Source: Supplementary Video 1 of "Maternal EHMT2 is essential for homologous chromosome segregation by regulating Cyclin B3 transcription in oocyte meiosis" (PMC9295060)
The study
The authors delete Ehmt2 in mouse oocytes with Gdf9-Cre, starting at the primordial follicle stage, and compare how mutant and control oocytes go through the first meiotic division in culture.

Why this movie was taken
It is the control (Ehmt2 fl/fl without Cre) for a Separase activity assay. Germinal vesicle oocytes were injected with mRNA for a modified Separase sensor, cultured in M2 medium for 2 h, then filmed by time-lapse confocal microscopy. The sensor sits on chromosomes and carries H2B-mCherry (red) and RAD21-eGFP (green); both together look yellow. Active Separase cuts RAD21, so eGFP leaves and only mCherry stays. One panel shows about ten oocytes in a merged view. The printed clock runs from 0 to 14 h 45 min over 60 frames, about 15 min apart. Scale bar 50, presumably µm. The top-right inset and 'Time' colour bar belong to the viewing software.

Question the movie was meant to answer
Does the sensor signal on the chromosomes change in control oocytes, and if so when, and what do the chromosomes do?

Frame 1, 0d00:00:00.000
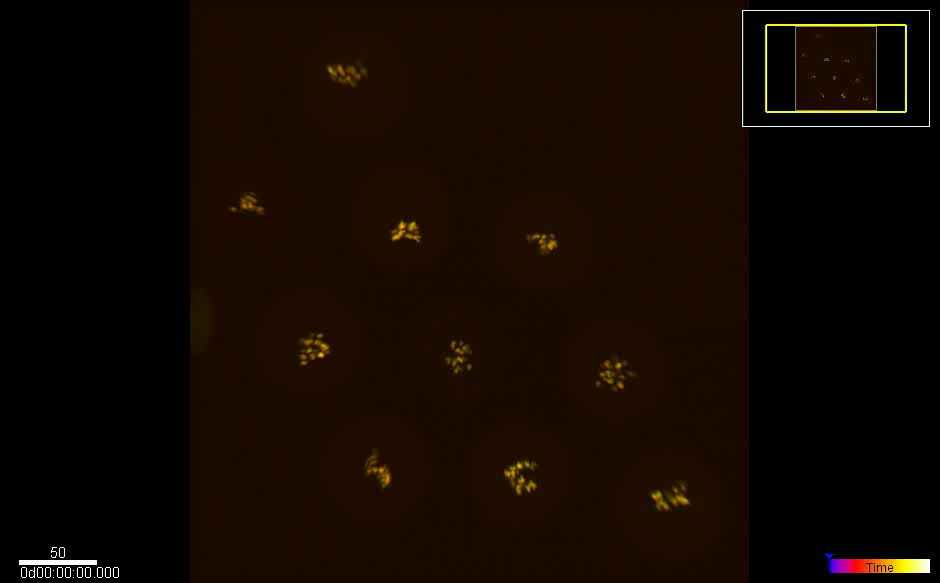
Each mouse oocyte here carries its chromosomes as bivalents, normally 20, in which homologous chromosomes are joined by crossovers and held by cohesin along the arms. From other work, spindle microtubules gather and align the bivalents over several hours while securin and cyclin B1-CDK1 keep Separase inactive. APC/C starts destroying surplus inhibitor in prometaphase and the rest once the spindle checkpoint is satisfied [PMC8280194]. Separase then cuts the meiotic cohesin subunit REC8, so homologs part and one set enters the first polar body. The injected sensor offers Separase a substitute substrate, RAD21, on the chromosomes: cleavage should release eGFP and leave H2B-mCherry behind. A similar sensor in mouse oocytes is cut only in about the last 30 minutes before polar-body extrusion [PMC12017502]. These control oocytes, with EHMT2 intact, set the normal timing for that switch.

At time zero, all ten oocytes with visible chromosomes have probably passed nuclear envelope breakdown and entered prometaphase I, because condensed, separate chromosome bodies lie in a single group roughly 17–22 µm long within each faintly outlined cytoplasm. Some groups are loose or curved and others flatter, suggesting that bivalents are still being gathered and that viewing angles differ; the spindle itself is unlabelled. Both fluorophores remain together on the chromosomes, so the sensor appears largely uncut, and no oocyte has split its chromosomes into two sets.

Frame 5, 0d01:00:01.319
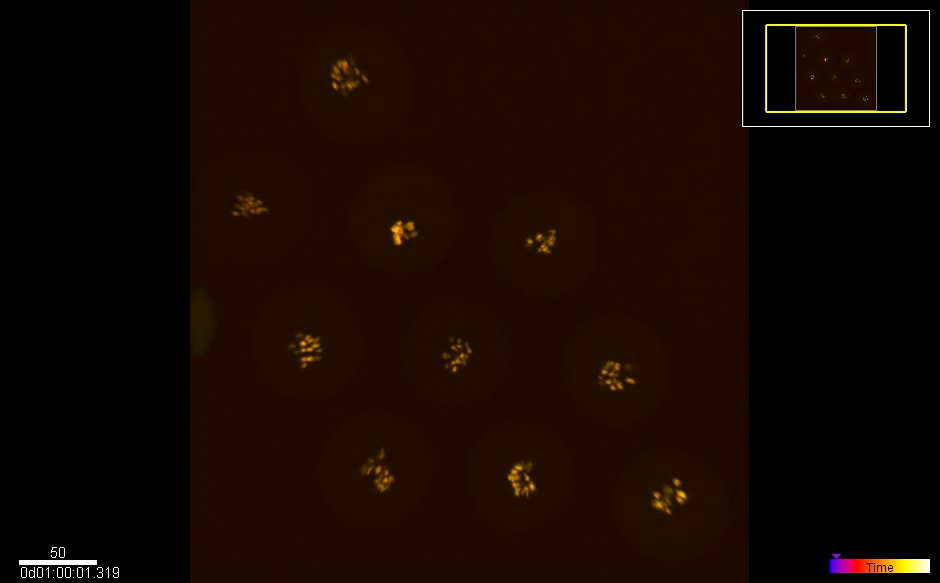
The oocytes are still in prometaphase I, with spindle microtubules probably moving and turning the bivalents before they form a stable plate. In the uppermost oocyte, a flattened band opens over the hour into a rounded, partly hollow group, while the curved group in the lower middle oocyte draws in but keeps a gap at its centre. In other mouse oocytes, bivalents form a ring-like belt around the young spindle before aligning, and these shapes fit that stage, though a turning spindle could also change the view. No oocyte parts its chromosomes into two sets.

The sensor's balance dips toward H2B-mCherry in all ten oocytes within the first 15 minutes, then wavers in all of them together. Separate cells would not activate Separase in step and then reverse it, so this is most likely an imaging fluctuation. RAD21-eGFP clearly remains on the chromosomes, and Separase appears inhibited.

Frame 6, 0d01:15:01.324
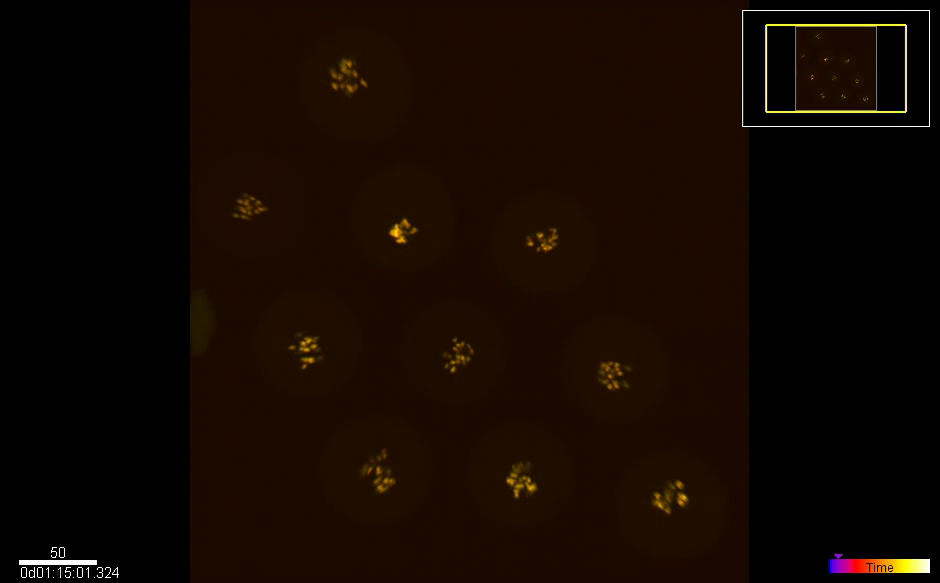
The bivalents are still being moved within each oocyte as prometaphase I continues. In the lower middle oocyte, they close most of the central gap within 15 minutes, and those along one edge dim, probably by moving out of focus. In the oocyte at the right of the middle row, an outlying bivalent is no longer distinct beside the main group, either drawn in or shifted in depth. The other groups change less. Such local rearrangement fits microtubules and chromosome motors pushing and pulling bivalents before stable attachment, although spindle rotation could contribute. No flat plate or separated set has formed.

RAD21-eGFP remains on the chromosomes. The balance moves slightly back toward eGFP in all ten oocytes at once, another shared imaging fluctuation, and nothing suggests that Separase has become active.

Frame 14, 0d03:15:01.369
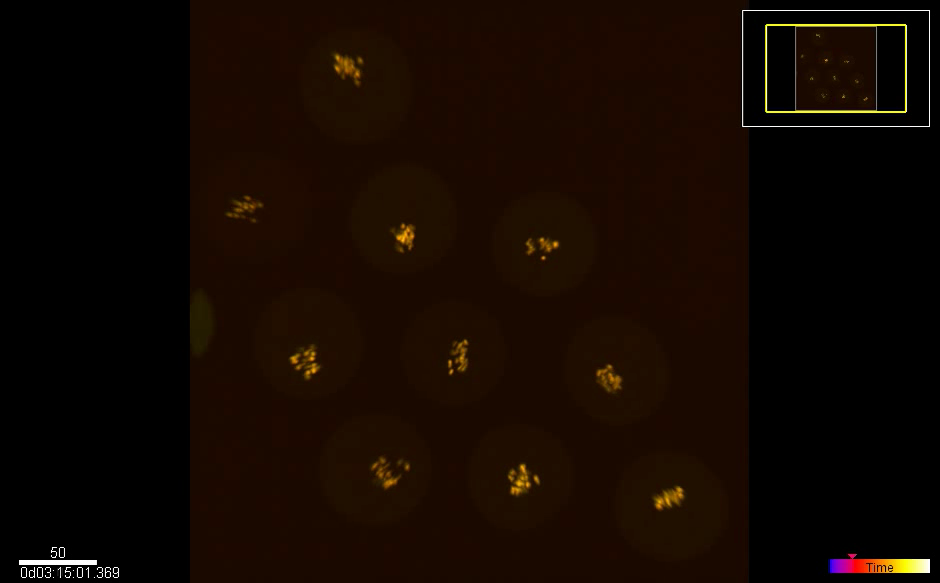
Bivalents are beginning to align and come under spindle tension, moving the oocytes from gathering chromosomes toward metaphase I. The lower right oocyte leads: its loose clusters start lining up by about 2 h, and by 3 h 15 min they form a short band of parallel, elongated bivalents lying across its width. This is what microtubules pulling homologous kinetochores toward opposite poles should produce, while crossovers and arm cohesion resist. In the central oocyte, an open ring narrows into a slim band, through alignment or a turning spindle. Bivalents also look longer and more parallel in the uppermost and upper left oocytes.

Progress is uneven: the oocyte at the right of the second row keeps scattered bivalents, with one lying apart, so some attachments are probably still being corrected.

RAD21-eGFP stays on the chromosomes and no homologs separate, so Separase still appears restrained. Cytoplasmic signal rises slightly, consistent with continued sensor translation outpacing chromosome binding.

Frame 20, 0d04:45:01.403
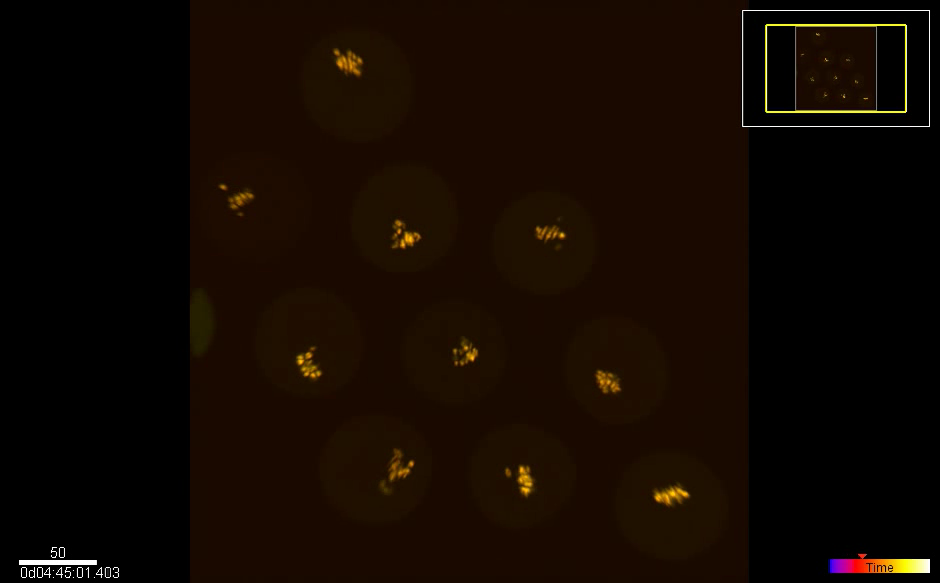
Alignment is spreading as microtubules and chromosome motors bring more bivalents to the spindle equator, carrying several oocytes into late prometaphase or early metaphase I. The oocyte at the right of the second row gathers its scattered bivalents into a short row of parallel bodies, suggesting that homologous kinetochores are now pulled toward opposite poles. The lower middle oocyte narrows its group to a compact plate but keeps one bivalent outside; the upper left oocyte also has an outlier, so some attachments are probably unfinished. The lower right oocyte holds its plate, showing that alignment does not immediately trigger anaphase.

The central oocyte's slim band reopens into a ring, so the earlier narrowing was more likely a tilting spindle than lasting alignment.

A dim, eGFP-rich patch appears beside the lower left oocyte's group, perhaps bivalents leaving focus or sensor aggregates. Separase cleavage should instead leave mCherry, and RAD21-eGFP persists on the chromosomes with no homologs separating.

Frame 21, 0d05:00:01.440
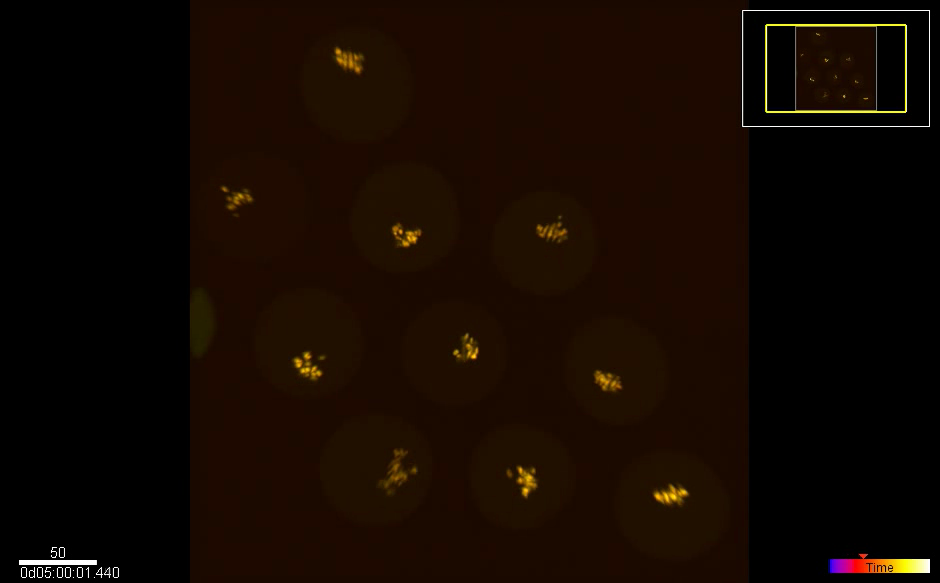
Bivalents are still settling onto the spindle, and alignment remains reversible. In the uppermost oocyte they become a neat row of elongated, parallel bodies, as expected when homologous kinetochores are pulled toward opposite poles while arm cohesion holds. The upper left oocyte's outlier now lies closer to its group. By contrast, the lower middle oocyte's compact plate loosens and keeps its outlier, and the oocyte at the right of the second row broadens its row with one bivalent offset. Attachment correction could cause this, although a rolling spindle could also expose the plate at another angle.

In the lower left oocyte, elongated bivalents now occupy the place of the dim eGFP-rich patch and join the main group. That favours chromosomes shifting in depth over sensor aggregates. The group looks longer and dimmer, but it has not split into two sets.

RAD21-eGFP persists on chromosomes in every oocyte, so Separase still appears inhibited at 5 h.

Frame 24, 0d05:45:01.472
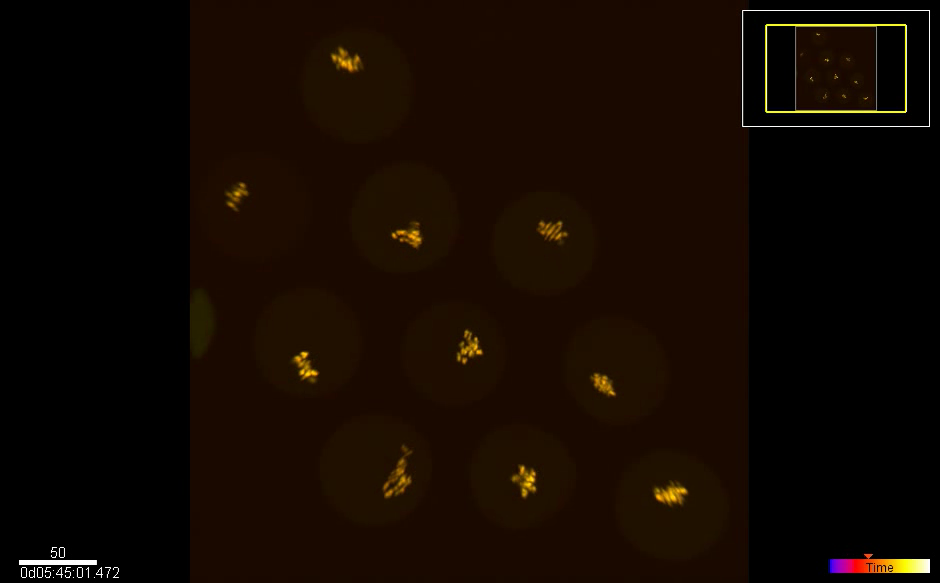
The oocytes are recruiting stray bivalents to the spindle equator, so more of them approach metaphase I. The upper left oocyte changes most, drawing a scattered group into a short row of parallel bivalents within about 30 minutes. The oocyte at the right of the second row takes in its offset bivalent, and the lower middle and lower left oocytes absorb outliers, although the lower left group keeps a trailing end. This rapid joining fits kinetochore motors and chromokinesins carrying bivalents along microtubules, though movement in depth could contribute.

The central oocyte lags: one bivalent strays, dims and is no longer distinct, while its group stays loose. The group in the middle oocyte of the second row also remains curved.

The lower right plate has now held for about 2.5 h. In other mouse oocytes, kinetochore fibres stabilise slowly, which may explain such waiting. RAD21-eGFP persists and no homologs separate, so Separase still appears inhibited.

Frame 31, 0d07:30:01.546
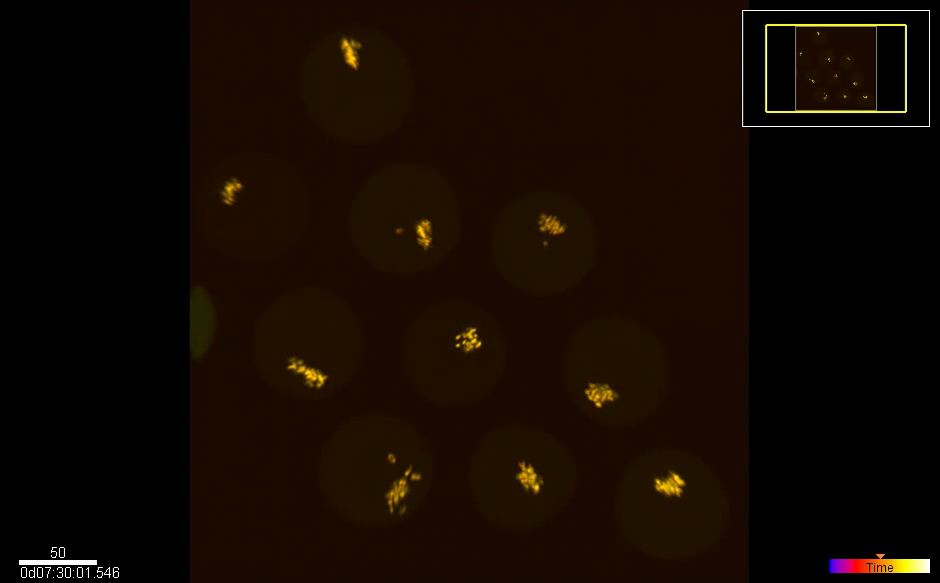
Alignment continues unevenly, and bivalents can still leave the plate. The middle oocyte of the second row gathers its curved group into a compact plate but leaves one small body behind. Its right-hand neighbour loses one from about 6 h 15 min, and it has not rejoined. Both strays lie to one side of the plate, probably toward a spindle pole, as expected if both homologous kinetochores face the same pole. The lower left oocyte fares worst: most of its bivalents form a slanted parallel group, but several are left behind, one briefly seen as a closed ring, as expected of homologs joined by crossovers on both arms. The central oocyte's group stays loose.

The uppermost plate tightens and turns. In the uppermost, upper left, right middle-row, lower right and lower left oocytes, the chromosomes move about 4–8 µm farther from the cell centre over about two hours, perhaps as actin carries the spindle to the cortex for polar-body formation; in the lower middle oocyte they stay central.

The sensor's balance dips toward H2B-mCherry around 6 h 30 min, then recovers, in all oocytes in step, which points to imaging. No homologs separate, so Separase still appears inhibited.

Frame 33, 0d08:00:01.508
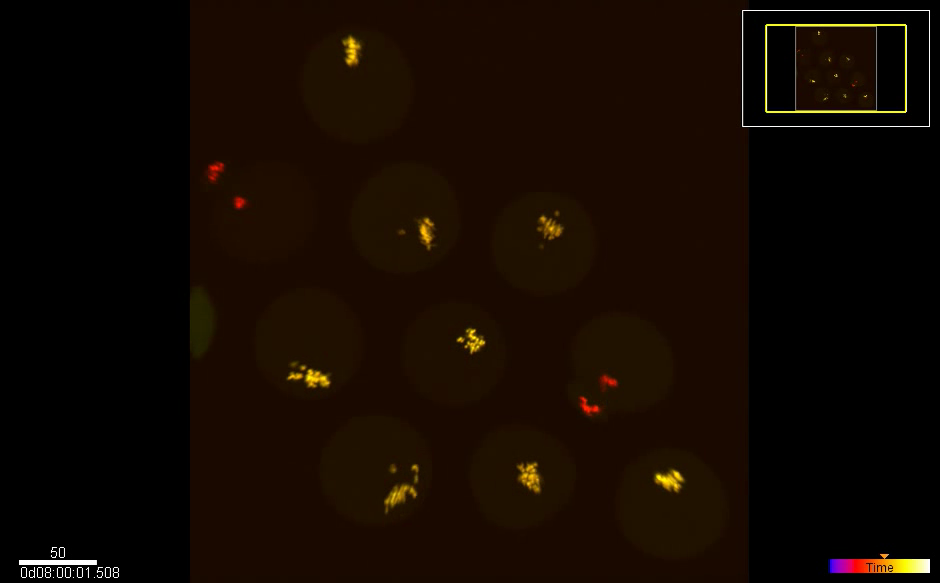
Separase switches on in two oocytes, the upper left one and the one at the right of the middle row, and both enter anaphase I. At 7 h 30 min each still holds one group carrying both fluorophores. By 7 h 45 min most RAD21-eGFP has left the chromosomes, H2B-mCherry remains, and two sets lie about 22 µm apart in the upper left oocyte and 15 µm apart in the other. Cutting and parting fall within one frame interval, so their order is unresolved, but the match implies that endogenous REC8 was cleaved at about the same time.

By 8 h the sets have moved to about 26 and 21 µm apart and compacted, with still less eGFP. The middle-row oocyte is pinching off a small lobe around its outer set, the first polar body forming, while the upper left oocyte's outer set sits at its edge.

The other eight keep eGFP, so the loss is not bleaching and each oocyte times its own switch. Strays persist in several, but whether one or two can sustain enough checkpoint signal is unclear, since mouse oocytes are reported to divide despite rare misaligned bivalents [PMC3898714]. The lower right plate, aligned for nearly 5 h, also waits.

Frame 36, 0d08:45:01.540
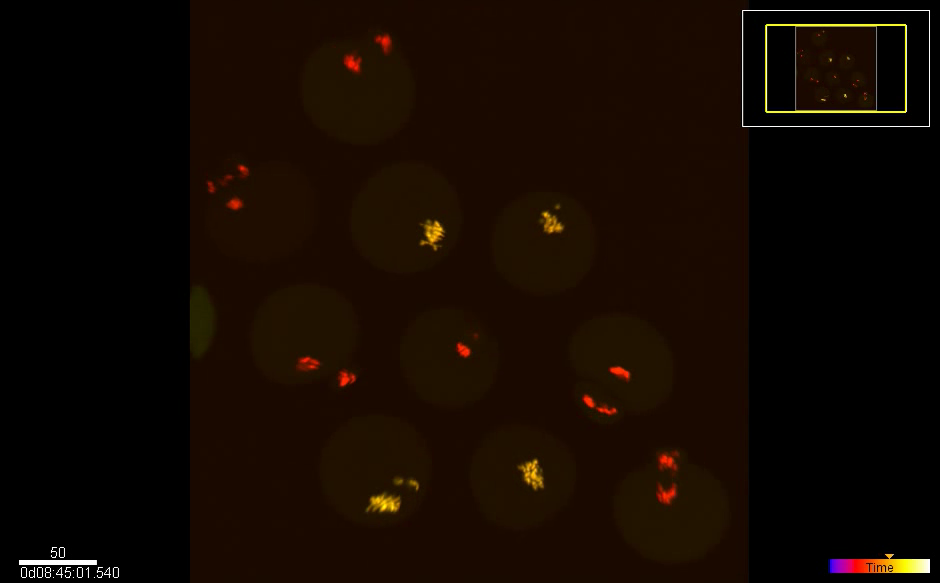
Separase switches on in four more oocytes, bringing the total to six. At 8 h 15 min, the uppermost, central, lower right and left middle-row oocytes all keep RAD21-eGFP on single groups; by 8 h 30 min it has largely gone. The lower right oocyte is caught midway, its eGFP only partly lost while two plates lie about 9 µm apart, so sensor cleavage overlaps the start of homolog separation. Fifteen minutes later its sets are about 21 µm apart, with trailing chromosome arms.

The central oocyte loses eGFP while still appearing as one loose cluster, then shows one compact set and a faint body, probably because its spindle points along the viewing axis.

In the middle-row oocyte at the right, the polar body is now distinct and the retained chromosomes form a short dense bar, the compact state expected soon after anaphase.

The other four keep eGFP. The second row's middle oocyte recovers its stray, and the lower left's strays draw closer, but neither enters anaphase.

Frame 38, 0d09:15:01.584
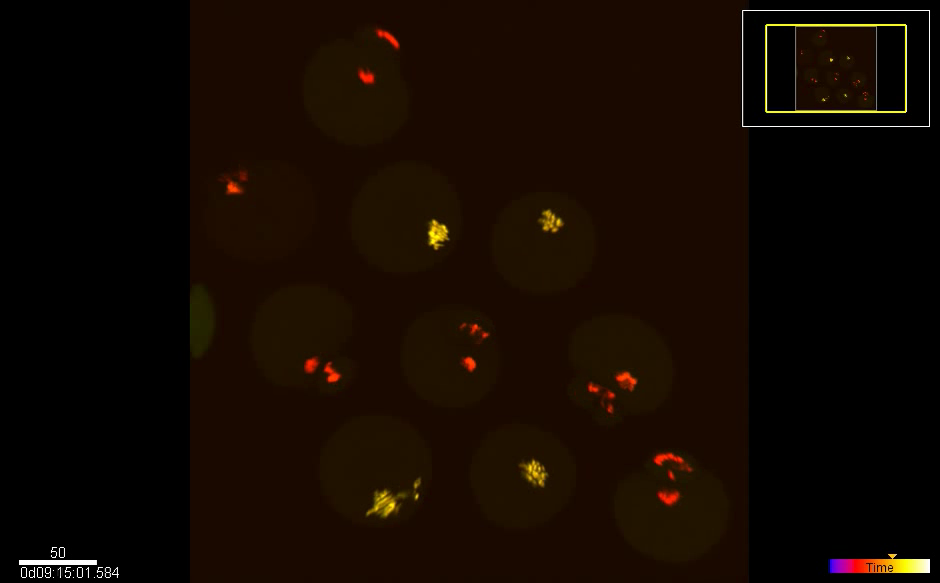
The six oocytes that have cleaved the sensor are completing meiosis I, with cytokinesis probably isolating one chromosome set in each first polar body. In the left middle-row oocyte, the sets draw back from about 26 to 15 µm apart while a polar body becomes distinct, as if anaphase elongation has given way to ring constriction compressing the spindle. In the uppermost and lower right oocytes, the outer set spreads into a cortical arc; the latter also has a body between its sets, perhaps a lagging chromosome. The central oocyte's faint body resolves into an outer set of several pieces, supporting the tilted-spindle reading. In the right middle-row oocyte, the retained bar becomes a clump and the polar-body chromosomes scatter.

A little eGFP is already back on retained chromosomes in the two earliest dividers. In the upper left oocyte it reaches about a quarter of the mCherry signal, roughly twice the share at 8 h 45 min and more than on its outer set. Probably newly made sensor is binding and surviving because Separase activity has fallen.

The other four keep RAD21-eGFP and unseparated bivalents. Two second-row oocytes gather their outliers, but the lower left still has strays, and none enters anaphase.

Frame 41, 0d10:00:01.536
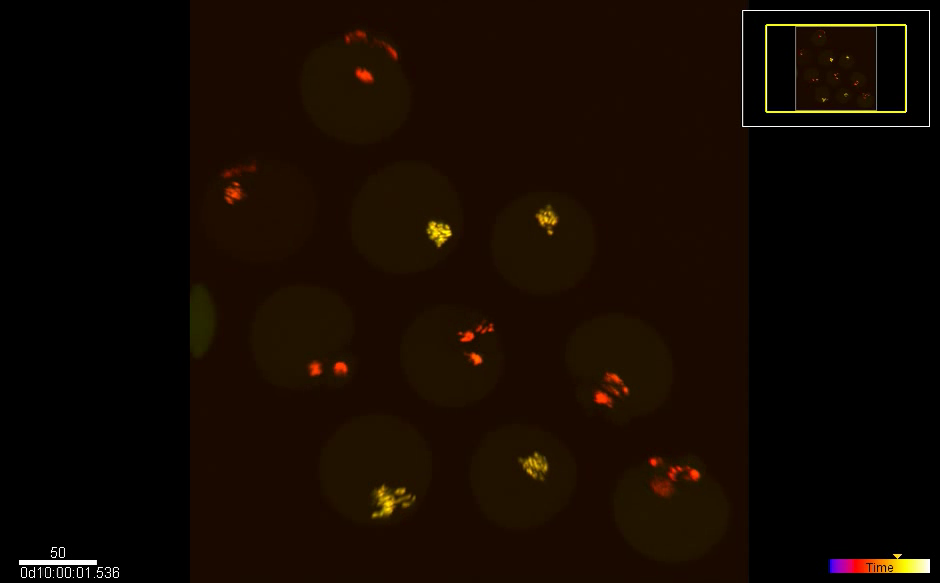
The earliest oocytes to divide are probably rebuilding a spindle for meiosis II, as CDK1 activity rises again without an interphase. About two hours after Separase switched on in them, the upper left and right middle-row oocytes resolve their retained clumps into parallel elongated bodies, presumably sister pairs still joined at their centromeres. The right middle-row oocyte's scattered polar-body chromosomes gather into a clump, while its polar body breaks into lobes, one of them apparently empty of chromosomes. Neither oocyte shows a clear metaphase II plate.

The four later dividers are still finishing meiosis I. In the central and lower right oocytes, the sets draw closer, consistent with midzone compression or tilting. The lower right oocyte's outer arc breaks into clumps, while its retained set dims, probably leaving focus; its suspected laggard can no longer be told from the outer pieces.

The six divided oocytes carry little RAD21-eGFP, but the central one now joins the first dividers in having more of it on the retained set than on the outer set, as expected if new sensor is escaping cleavage. The other four keep it in full, so Separase still appears inhibited: the lower left oocyte draws its strays into one loose group, while the right second-row oocyte again has one displaced.

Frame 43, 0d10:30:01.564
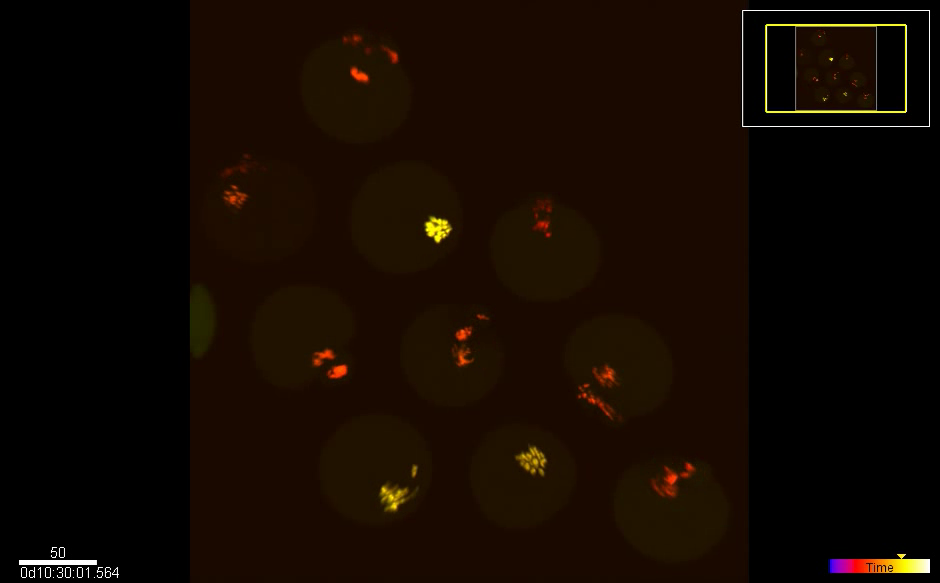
Separase switches on in a seventh oocyte, the right one of the second row. It loses RAD21-eGFP and parts its chromosomes into two sets between 10 h and 10 h 15 min; by 10 h 30 min the outer set lies at or beyond the cytoplasm's edge, as expected as polar-body extrusion begins. A bivalent was still displaced at 10 h, so one misaligned bivalent did not hold Separase off. That fits reports that mouse oocytes divide despite rare misaligned bivalents [PMC3898714] and start destroying securin before alignment is complete [PMC8280194]. A body trailing the inner set could be a laggard.

Among earlier dividers, the upper left, central and left middle-row oocytes loosen or spread their retained chromosomes, probably as meiosis II spindles form. The right middle-row oocyte's polar-body chromosomes disperse again.

The remaining three keep RAD21-eGFP. The lower left oocyte's loose group has shed a bivalent about 20 µm away, while the other two stay gathered. The second row's middle oocyte brightens abruptly in both fluorophores, more likely because its chromosomes shift in depth than because of new sensor loading.

